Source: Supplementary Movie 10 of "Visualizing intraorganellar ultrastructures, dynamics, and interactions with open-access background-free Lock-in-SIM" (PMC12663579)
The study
The authors present Lock-in-SIM, a way of reconstructing two-dimensional structured illumination microscopy (SIM) images that uses the known striped illumination to separate in-focus signal from background. They compare it with other SIM reconstructions and use it to film organelles in live cells.

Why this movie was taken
It is a two-colour live-cell test. Magenta is the endoplasmic reticulum (ER) and green is lysosomes, as labelled in the frames. The methods describe U2OS cells expressing Sec61β-SNAP with a DY549 dye (ER) and Rab7-Halo with an AF488 dye (lysosomes); that this movie used exactly this labelling is likely but not stated. No drug or mutation is mentioned. The large upper panel is the Lock-in-SIM image. The white box is enlarged below, reconstructed by IM-SIM (left) and Lock-in-SIM (right). The printed clock runs from 0.00 to 251.97 s; the frame interval is not given. Scale bar 1 µm, for the large panel.

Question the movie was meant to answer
How do the ER and lysosomes change in shape and position over time, and how does the boxed region look in the two reconstructions?

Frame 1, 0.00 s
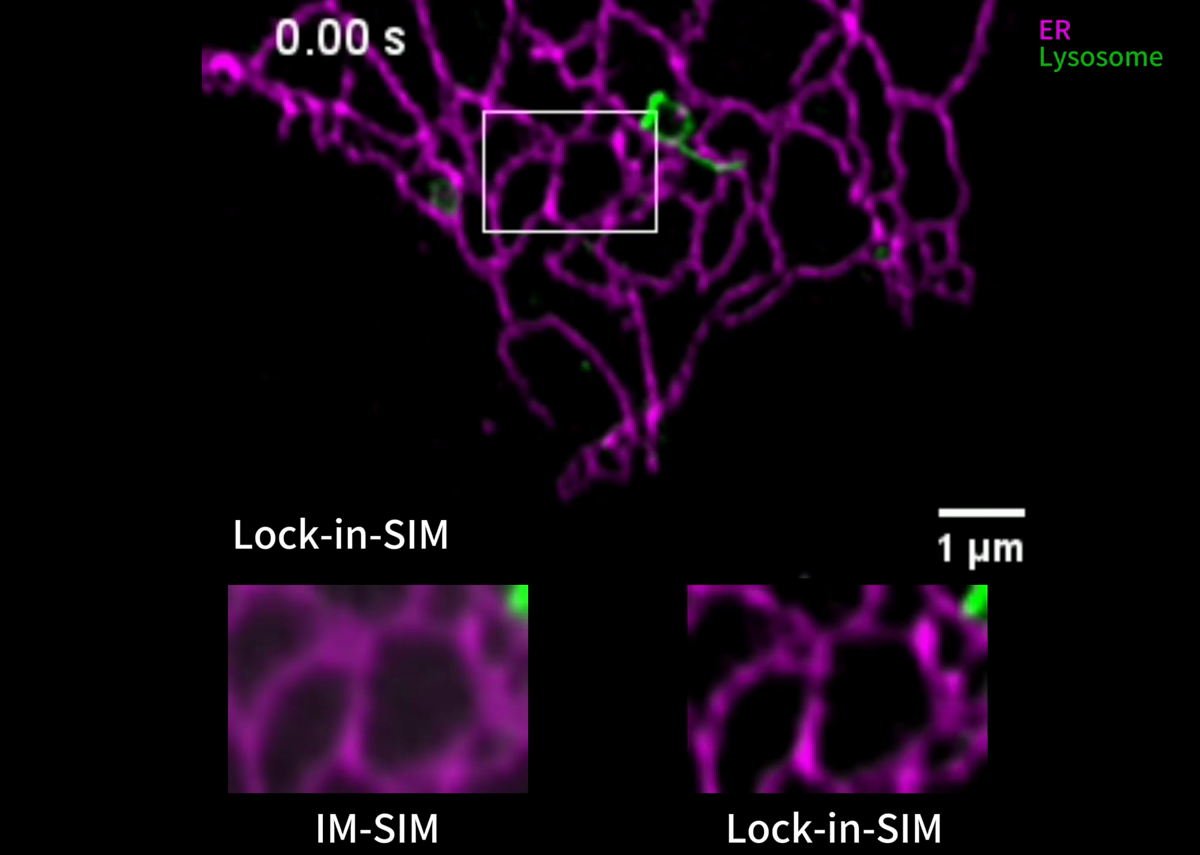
The cell's thin outer margin holds a web of ER tubules, a single continuous membrane system joined at three-way junctions, with late endosomes and lysosomes lying among its strands. In other cells, reticulons and REEPs curve the tubules, atlastins fuse them into junctions, and motors or growing microtubule tips pull out new ones. Lysosomes ride the same microtubules and touch the ER at contact sites, so a moving lysosome can pull a tubule along or reshape the mesh. The movie follows both organelles for about four minutes, without any stated perturbation, to see how they rearrange.

At the start the ER is an open network of polygons, mostly about a micrometre across, with tubules that end freely toward the cell edge, where growth or retraction would be easiest to catch. One lysosome beside the boxed region appears as a bright cap on a ring about half a micrometre wide, with a thin process of nearly a micrometre running among the ER strands. That is probably a membrane tubule, of the kind lysosomes extend along microtubules; if Rab7 is the label, it may be a late endosome. Fainter, rounder compartments sit within ER meshes at both flanks, close enough for contact, though proximity alone does not prove tethering. In the box, Lock-in-SIM separates tubules that haze blurs in IM-SIM.

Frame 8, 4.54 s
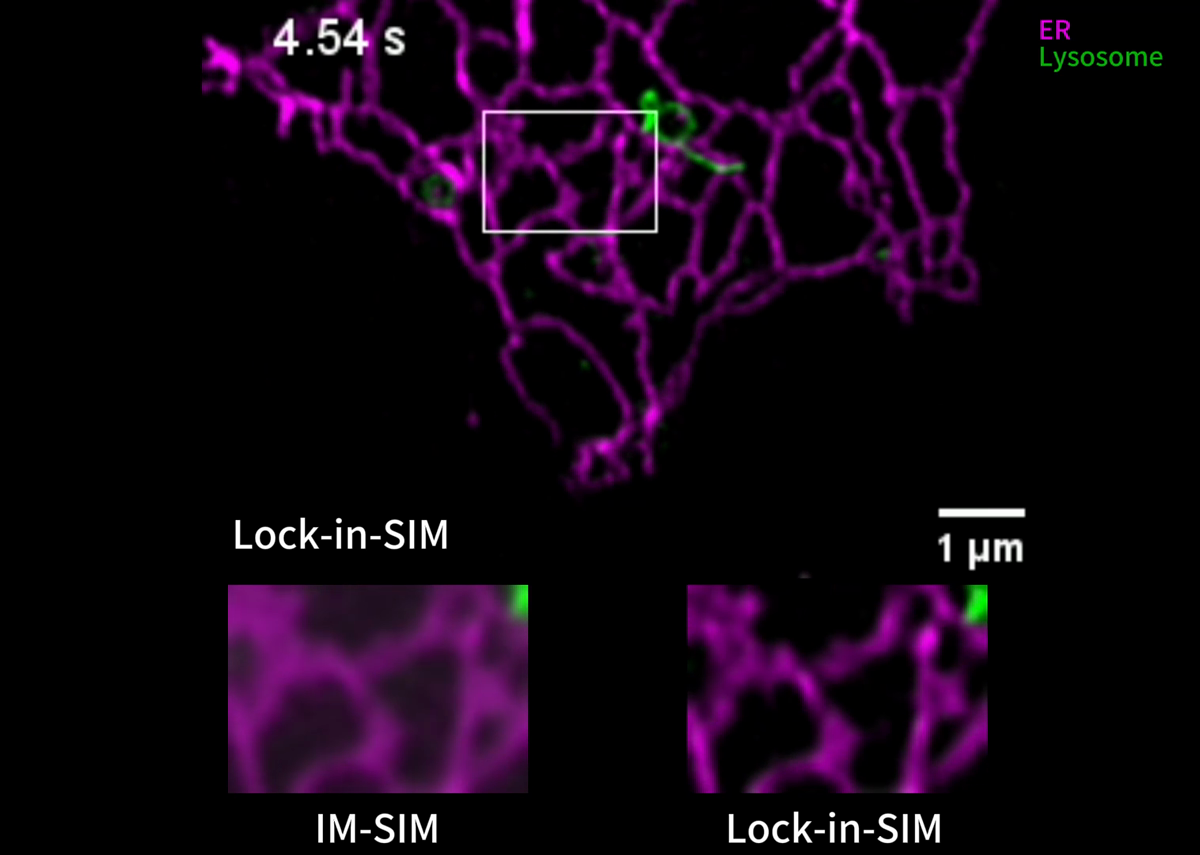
The ER is rearranging its mesh within seconds, while the large lysosome next to the box barely moves. In the box, the tubule separating two polygons bows and its lower junction slides about 0.2 µm toward the lysosome. The polygon on that side narrows from rounded to roughly triangular, and its far wall pulls nearly straight. A junction sliding along continuous membrane, with tubule tension shortening the strands, would explain this, probably helped by cytoskeletal forces. At 2.27 s between images, fusion or breakage of tubules cannot be excluded. ER membrane also thickens at the box's inner corner, either a small sheet or tubules too crowded to resolve.

The big lysosome keeps its cap, ring and thin process in place, so its transport is unlikely to be driving the change, and the process is no brief fluctuation. The lysosome at the left flank now shows a clearer ring with ER curving closely around it, consistent with contact but not proof of tethering.

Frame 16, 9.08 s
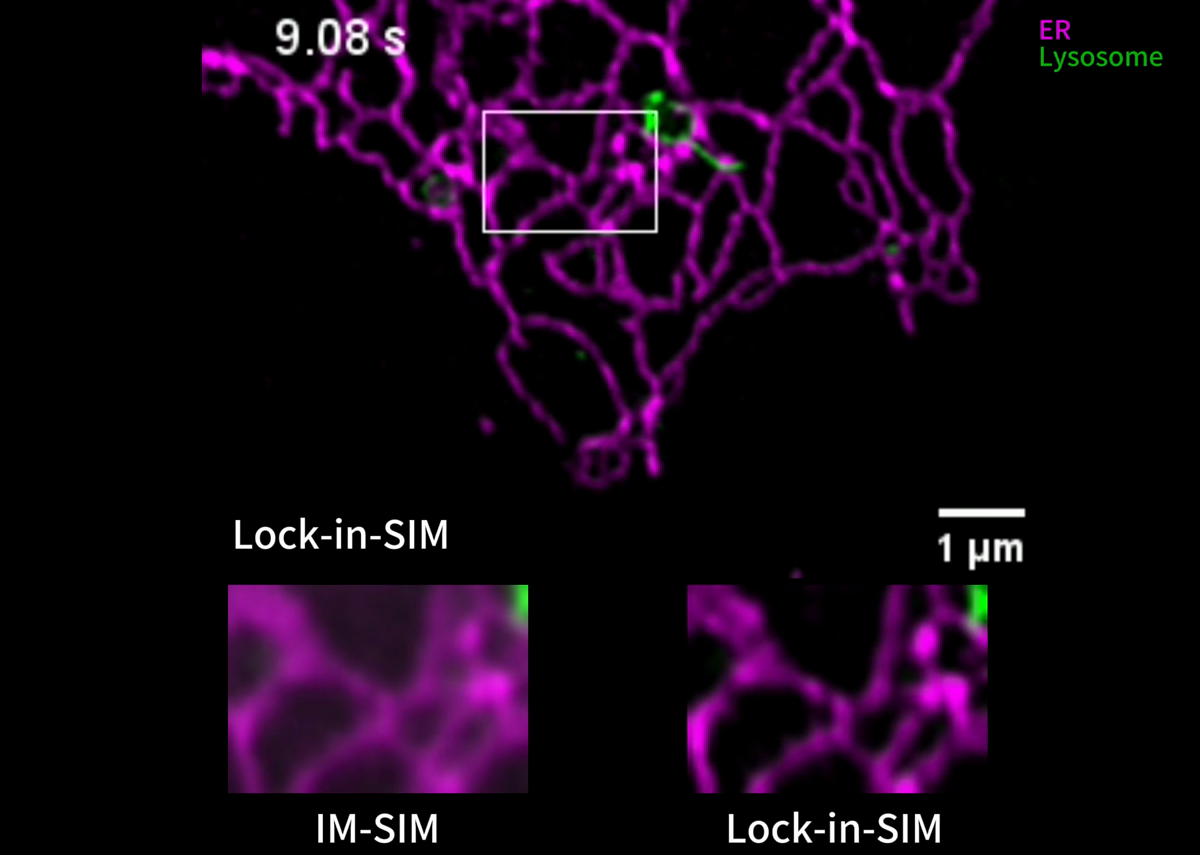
The ER remakes its mesh beside the large lysosome faster than the images sample it. By 6.81 s a cross-strand divides the triangular polygon, leaving an upper mesh about half a micrometre wide. By 9.08 s that mesh has given way to smaller, narrower ones, while the polygon on its inner side dips in a V toward the central junction. A growing tubule fusing with its neighbour, probably through atlastin, could add the strand, and junction sliding could then close the mesh. A tubule moving into focus would look similar.

ER signal also gathers into bright nodes beside the lysosome and along its ring. These are probably crowded junctions or tiny sheets, since short tubules can drain their membrane into such nodes. The lysosome keeps its cap, ring and process nearly in place, so it may act as an anchor but is not towing the network. At the right flank, a free ER tubule lengthens by roughly 0.1 µm, while the large outer polygons hold their shape, so remodelling is uneven.

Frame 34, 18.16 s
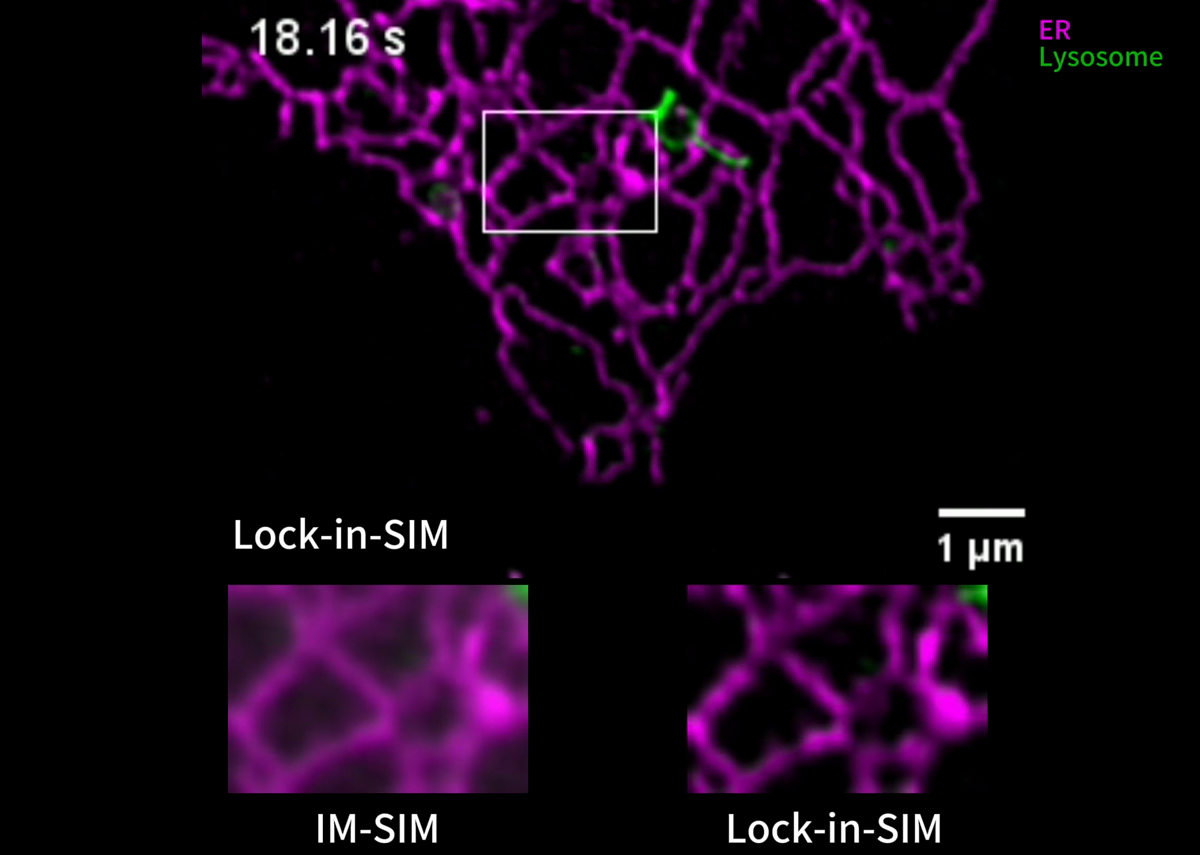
The ER beside the large lysosome pulls its scattered nodes together and thins the surrounding mesh into clearer tubules. Several nodes give way mainly to one, about 0.3 µm across, which is dominant by 11.35 s and persists, while its upper neighbour draws out into a strand. Tension that shortens the linking tubules and merges junctions, probably draining membrane into the node, would do this. The thick inner-corner ER resolves into thin strands around a diamond-shaped polygon, favouring a transient sheet or crowded tubules over a stable sheet.

The lysosome keeps its ring and process within about 0.1 µm, but its cap swings round the ring, from the side facing the box toward the cell interior, and becomes a short rod. The process holds still meanwhile, so this Rab7-type domain is probably sliding or reshaping on the membrane and the whole organelle is not turning. By 18.16 s an ER strand that bent toward the ring runs straighter past it, perhaps after losing contact. The left-flank lysosome shifts only about 0.1 µm toward the cell edge.

Remodelling now reaches the outer ER too: a smoothly arched wall near the tip becomes kinked.

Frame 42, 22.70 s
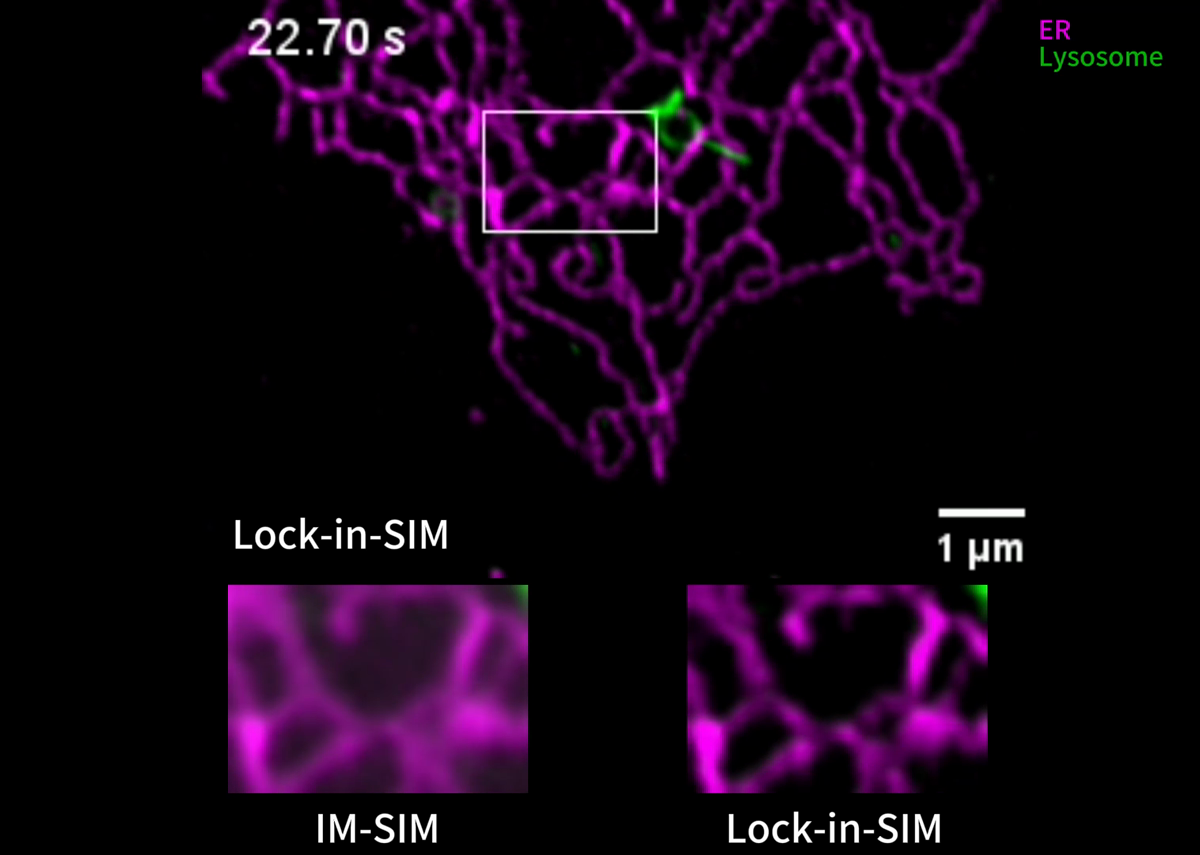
The ER collapses one polygon and opens another beside a lysosome that stays put. In the box, the diamond's upper junction slides roughly 0.3 µm toward the cell edge in 4.5 s. Its polygon shrinks through a triangle to a small mesh, while the mesh above widens to nearly a micrometre. By 20.43 s a tubule ends freely in that opening, and by 22.70 s it is a short hook. A cross-strand that broke, or a growing tip that failed to fuse, probably recoiled under membrane tension, though tilting out of focus is possible.

The bright node shrinks, then spreads into a dimmer patch, so it is a passing membrane store rather than the lasting hub I suggested.

Farther out, the big polygon's sagging lower wall pulls straight as a side strand's junction shifts inward, and a small mesh below the box opens into a curl. The right-flank free tubule retracts about 0.2 µm, undoing its earlier growth. The large lysosome's ring and process hold, so towing by it remains unlikely.

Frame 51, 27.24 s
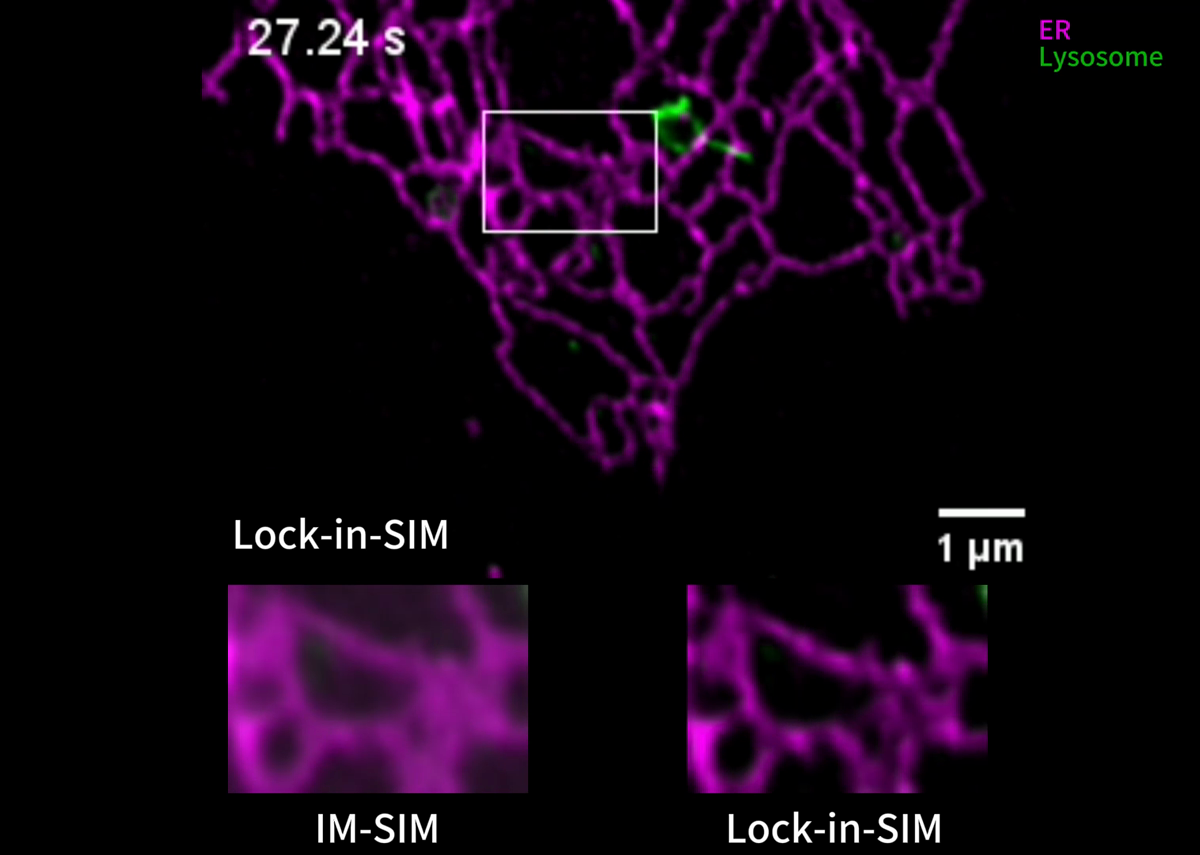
The ER closes the gap beside the lysosome and then pulls the new boundary inward. By 24.97 s the free hook is gone, and a continuous strand sags across its place. By 27.24 s that strand pulls nearly straight, its lysosome-side attachment roughly 0.4 µm lower, and the polygon beneath shrinks. The hook's tip probably fused with the opposite tubule, after which the junction slid under tension; that favours a searching tip over mere recoil, though a strand moving into focus could look similar.

Next to it, the node tightens at 24.97 s, then disperses into a fine tangle, again behaving as a passing membrane store. The small mesh at the box's outer corner rounds up, while its neighbouring walls thicken.

On the outer arc, a loop about 0.4 µm wide resolves into a simple junction with straighter arms, as expected if tension takes up slack tubule. The lysosome's rod shortens back toward a cap, but its ring and process stay put, so these changes still need no towing.

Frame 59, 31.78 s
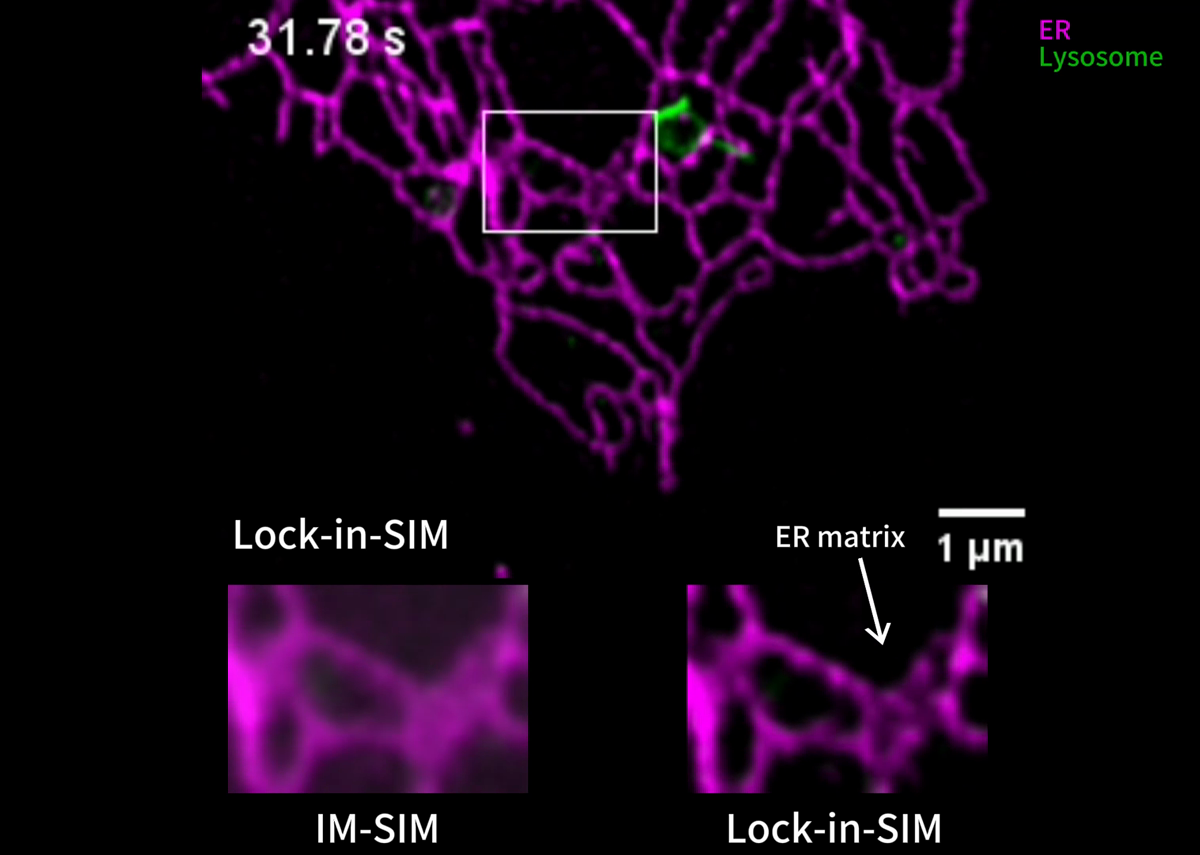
The ER keeps a compact tangle of membrane beside the lysosome while its tubules shift around it. The authors label this patch "ER matrix"; in other cells, such matrices are tightly packed tubules and junctions that look like solid sheets at lower resolution. Here Lock-in-SIM shows strands and small gaps where IM-SIM shows a nearly uniform patch. Calling it a passing membrane store was probably too simple: it lasts through this interval while its internal strands rearrange.

The matrix's inner edge retreats about 0.2 µm toward the cell margin. The strand feeding it bows by 29.51 s, then pulls straight by 31.78 s, and the polygon beneath shrinks, consistent with tension hauling in slack tubule. The round mesh at the box's corner is squeezed into a slit.

Elsewhere, the curl below the box opens into a wide loop, and short side branches enter two right-flank polygons, probably searching tips. The large lysosome still holds its place.

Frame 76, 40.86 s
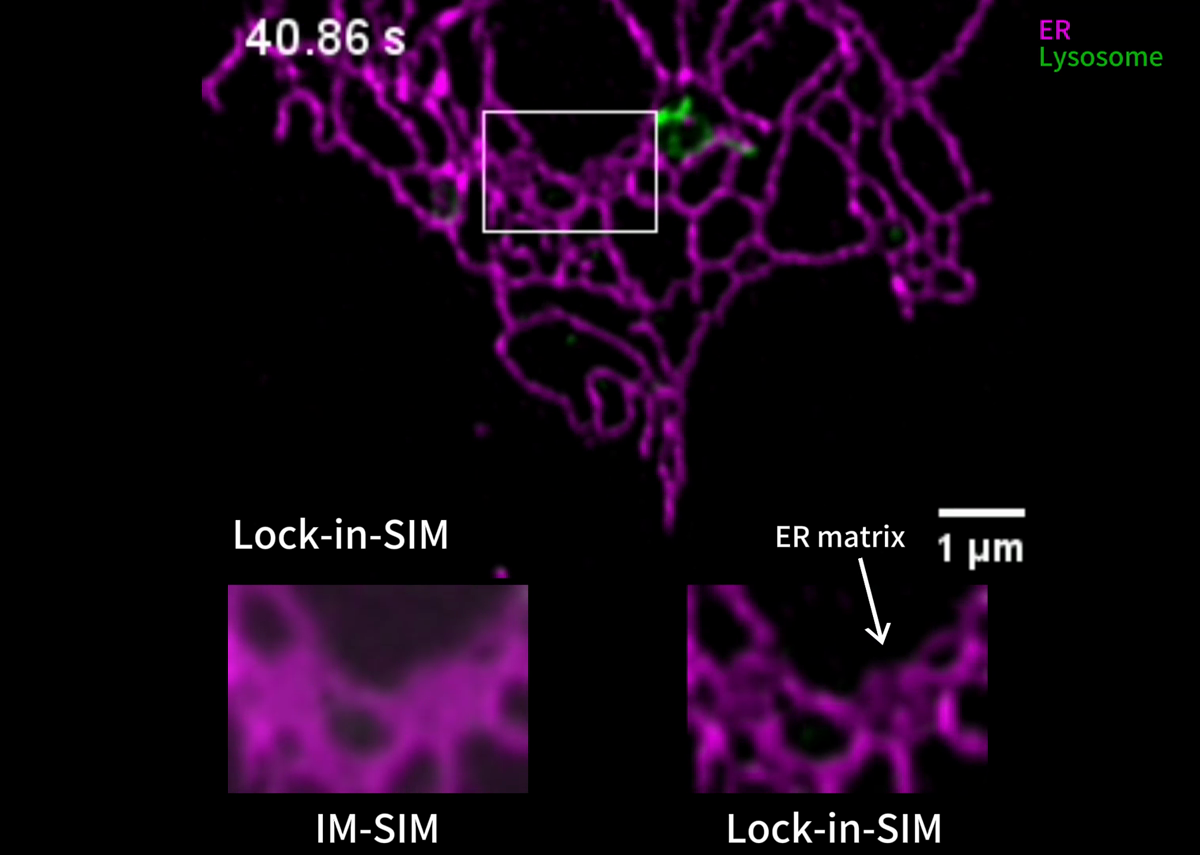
The ER converts more of its open mesh into matrix while extending a tubule bundle toward the cell edge. Through 36.32 s, dense ER stays mainly beside the lysosome. By 38.59 s, packed strands also surround the inner polygon, and the thick ER along the box's left-flank side, away from the lysosome, thins and breaks up. Its membrane probably spread into the new tubules and junctions, though ER moving into focus could contribute. By 40.86 s the polygon is a smaller opening shifted toward the cell margin, and the matrix lines much of the box; IM-SIM blurs it into an almost continuous sheet.

The outermost ER tip advances steadily, about 0.45 µm in 9 s. That is slow for a motor-pulled tubule, since growing ER tubules in other cells reach about 1 µm/s (PMC11494354), so a growing microtubule tip or cell-edge protrusion is plausible. Its thick stalk separates into neighbouring strands, one ending freely. The side branches at the right flank disappear, consistent with failed searches. The large lysosome's cap breaks into patches, yet its ring and process barely move, so towing still cannot explain the spread.

